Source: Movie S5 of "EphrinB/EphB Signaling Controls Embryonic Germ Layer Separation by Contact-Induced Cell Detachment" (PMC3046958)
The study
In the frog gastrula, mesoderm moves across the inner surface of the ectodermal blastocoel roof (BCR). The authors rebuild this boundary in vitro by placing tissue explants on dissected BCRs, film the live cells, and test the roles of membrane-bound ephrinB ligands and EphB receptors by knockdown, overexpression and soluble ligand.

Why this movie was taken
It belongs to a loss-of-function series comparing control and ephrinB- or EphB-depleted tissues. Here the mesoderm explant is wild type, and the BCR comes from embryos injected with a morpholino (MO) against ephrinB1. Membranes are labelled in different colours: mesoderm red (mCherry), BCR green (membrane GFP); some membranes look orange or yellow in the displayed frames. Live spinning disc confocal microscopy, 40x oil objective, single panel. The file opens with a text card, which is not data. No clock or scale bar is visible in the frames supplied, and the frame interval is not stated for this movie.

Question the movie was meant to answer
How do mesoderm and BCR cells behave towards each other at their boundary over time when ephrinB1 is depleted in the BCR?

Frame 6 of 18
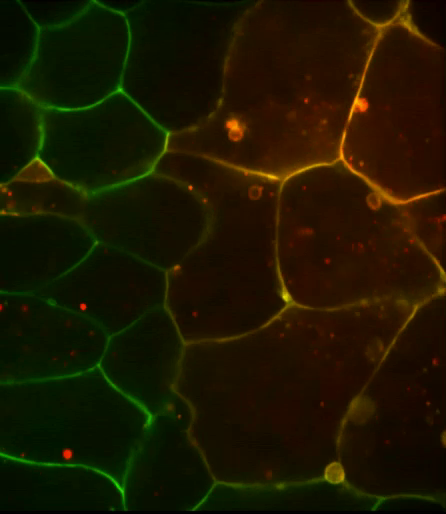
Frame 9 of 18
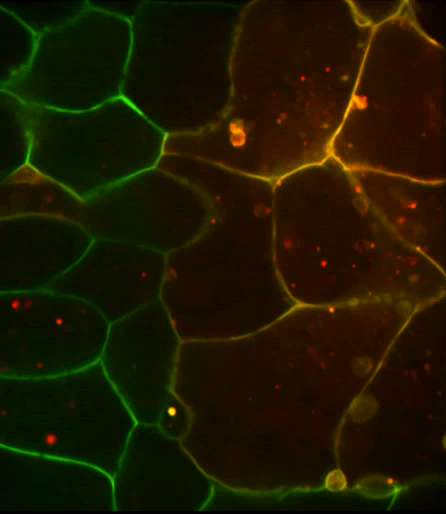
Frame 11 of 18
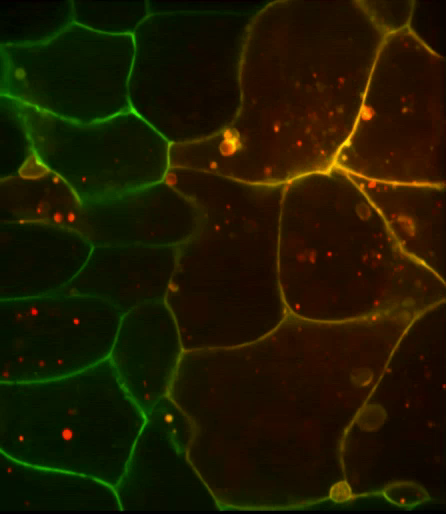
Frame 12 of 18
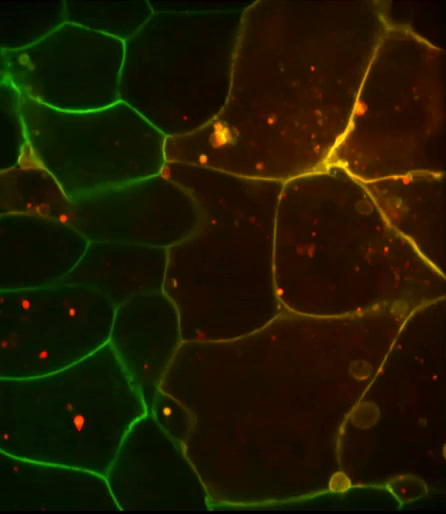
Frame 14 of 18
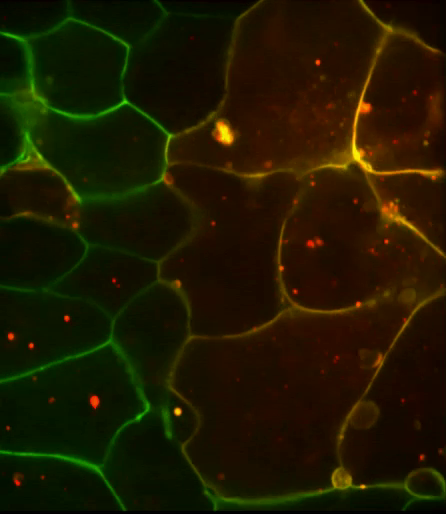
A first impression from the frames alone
A membrane-outlined lens appears at a second heterotypic contact and travels along it. Seen: a hazy GFP-bearing patch at frame 7 resolves into an oval profile at frame 8. From about frame 9 the profile enlarges and moves steadily away from the spherical body, leaving the field edge around frame 15. The sphere stays on its vertex throughout, so whole-field drift does not explain the movement. The interface looks closed again behind the profile. The notes followed only the lens on the other part of the boundary. Inference: this could be a mobile fluid pocket (adhesion opening in front and resealing behind), a bleb, or a roof cell process running along the contact. A moving pocket would be a form of local, self-healing separation that 'contacts are maintained' would miss.

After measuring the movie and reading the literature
Membrane-outlined oval slips along a tissue contact
In one frog-embryo movie a single oval outlined by membrane appears where mesoderm touches the roof tissue and shifts along the contact, which looks closed behind it; whether it is a squeezed-in cell fragment or process or a brief pocket of fluid cannot be settled from this recording.

The tests that would identify this object, a fluid dye, a z-stack or a cytoplasmic label, are not available, and the strictest colour test I could run was not decisive. What follows rests on one event in one movie.

Wild-type mesoderm lies against roof tissue depleted of ephrinB1. Beside a round body parked where two mesoderm cells meet the roof, the contact is a single line in frames 5-6. In frame 7 it opens into a triangle over a junction between two roof cells; in frame 8 an oval sits there, and by frame 16 only its rim remains at the field edge. The first reader saw a real thing.

Its left tip goes from about 17 to 101 px from the round body, whose own position and area hardly change, and the oval passes from left to right of the roof junction. Drift does not make this movement. It is uneven, however: it stalls, then jumps between frames 10 and 11, exactly where the whole field jumps by about 10 px, so continuity there is inferred. The oval becomes taller and rounder, not steadily longer. A similar slit was present in frame 3 and gone by frame 4.

If mesoderm and roof had simply parted around fluid, the lower edge should be roof membrane alone. Its red/green ratio is above all sampled distant roof-roof borders in 7 of 8 frames. Against the roof junction right beside it, measured the same way, it is above the median in 7 of 8 frames but above the full range in only 3 of 8, and below the median in frame 13. Red haze may therefore account for much of it. Puncta inside the oval are more than random mesoderm-side windows usually give, but there are four, two of them near the rim, and debris could do the same. I lean to a bleb, process or fragment, probably mesodermal, at about 45%, with a fluid pocket at about one in three.

None of five other movies showed an equivalent (0 of 5), although two were only sampled. None repeats this condition, so dependence on ephrinB1 is untested.

The card says contacts are maintained, yet the paper plots about 0.2 events per cell per hour here, so a small opening would not contradict it. Another Xenopus study filmed transient two-sided gaps at contacts within mesoderm, so only the displacement would be new. In sum: a real but single and partly inferred event, of unknown nature and modest interest.

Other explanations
(1) Transient fluid pocket or local separation with resealing, about 33%. FOR: frame 7 opens exactly over a roof vertex; the upper edge has mesoderm colour and the lower edge is greener; the local-stub control leaves a roof-only lower edge possible in 5 of 8 frames; transient two-sided gaps within contacts are known in Xenopus gastrula mesoderm; residual attach/detach events are plotted for this condition. AGAINST: frames 9, 12 and 14 of the local test, the puncta, the late rounding. Interior brightness does not decide: in frames 8-10 it exceeds both cytoplasms, in 11, 12 and 14 it resembles cytoplasm or haze.

(2) Roof bleb or roof process, about 12%. FOR: ruffled roof-GFP patch in frame 7, a roof-green ring in frame 3, greener rim in 13-14. AGAINST: mesoderm-coloured upper edge with almost no roof component in frames 8-12.

(3) Different bodies crossing focus, or a tilted process cut at changing depth, about 10%. FOR: the field jump at 10-11 and hazy interiors in frames 7-9 and 13. AGAINST: steady sphere area and a smooth rim sequence in frames 11-16. No z-stack.

(4) Drift or compression: not a full explanation, because the oval moves relative to both the sphere and the roof junction.

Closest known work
PMC12448319 (opened, passages): nearest. Time-lapse of GFP-membrane-labelled Xenopus prechordal mesoderm explants shows two-sided gaps appearing transiently at cell contacts, and peeling and zipping of membranes at contact margins; the authors liken them to blisters. Same: lens-like opening in a contact, which closes again. Differs: within mesoderm, not across the ectoderm boundary with ephrinB1 knockdown; the passages read describe no gap moving along a contact. Left as new under the pocket reading: only the displacement, in one event.
PMC3046958 (source, opened): detachment spreads along the boundary, protrusions enter gaps, residual events in eB1 morphants. Differs: no closed oval described.
PMC4172438 (opened, passages): attach/detach cycles between single ectoderm and mesoderm cells; no moving lens there.
PMC5537356 (abstract opening only): ephrin-Eph repulsion maintains separation.
Searches for travelling blebs, pockets or fragments gave no closer match among titles and openings returned.

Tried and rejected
Field drift, rejected by sphere and junction tracking. Gross focus change, made unlikely by sphere area. Interior brightness as a fluid test, undecided because of haze. Peak colour ratios with hand ellipses, replaced by integrated edges, then rechecked against the local stub with the same method, which weakened my first reading that mesoderm membrane clearly lines both edges. Simple gap from colour alone (yellow above, green below): not established either. Rings in S1 and S3 as repeats: not seen to travel along a closed contact in the frames viewed.

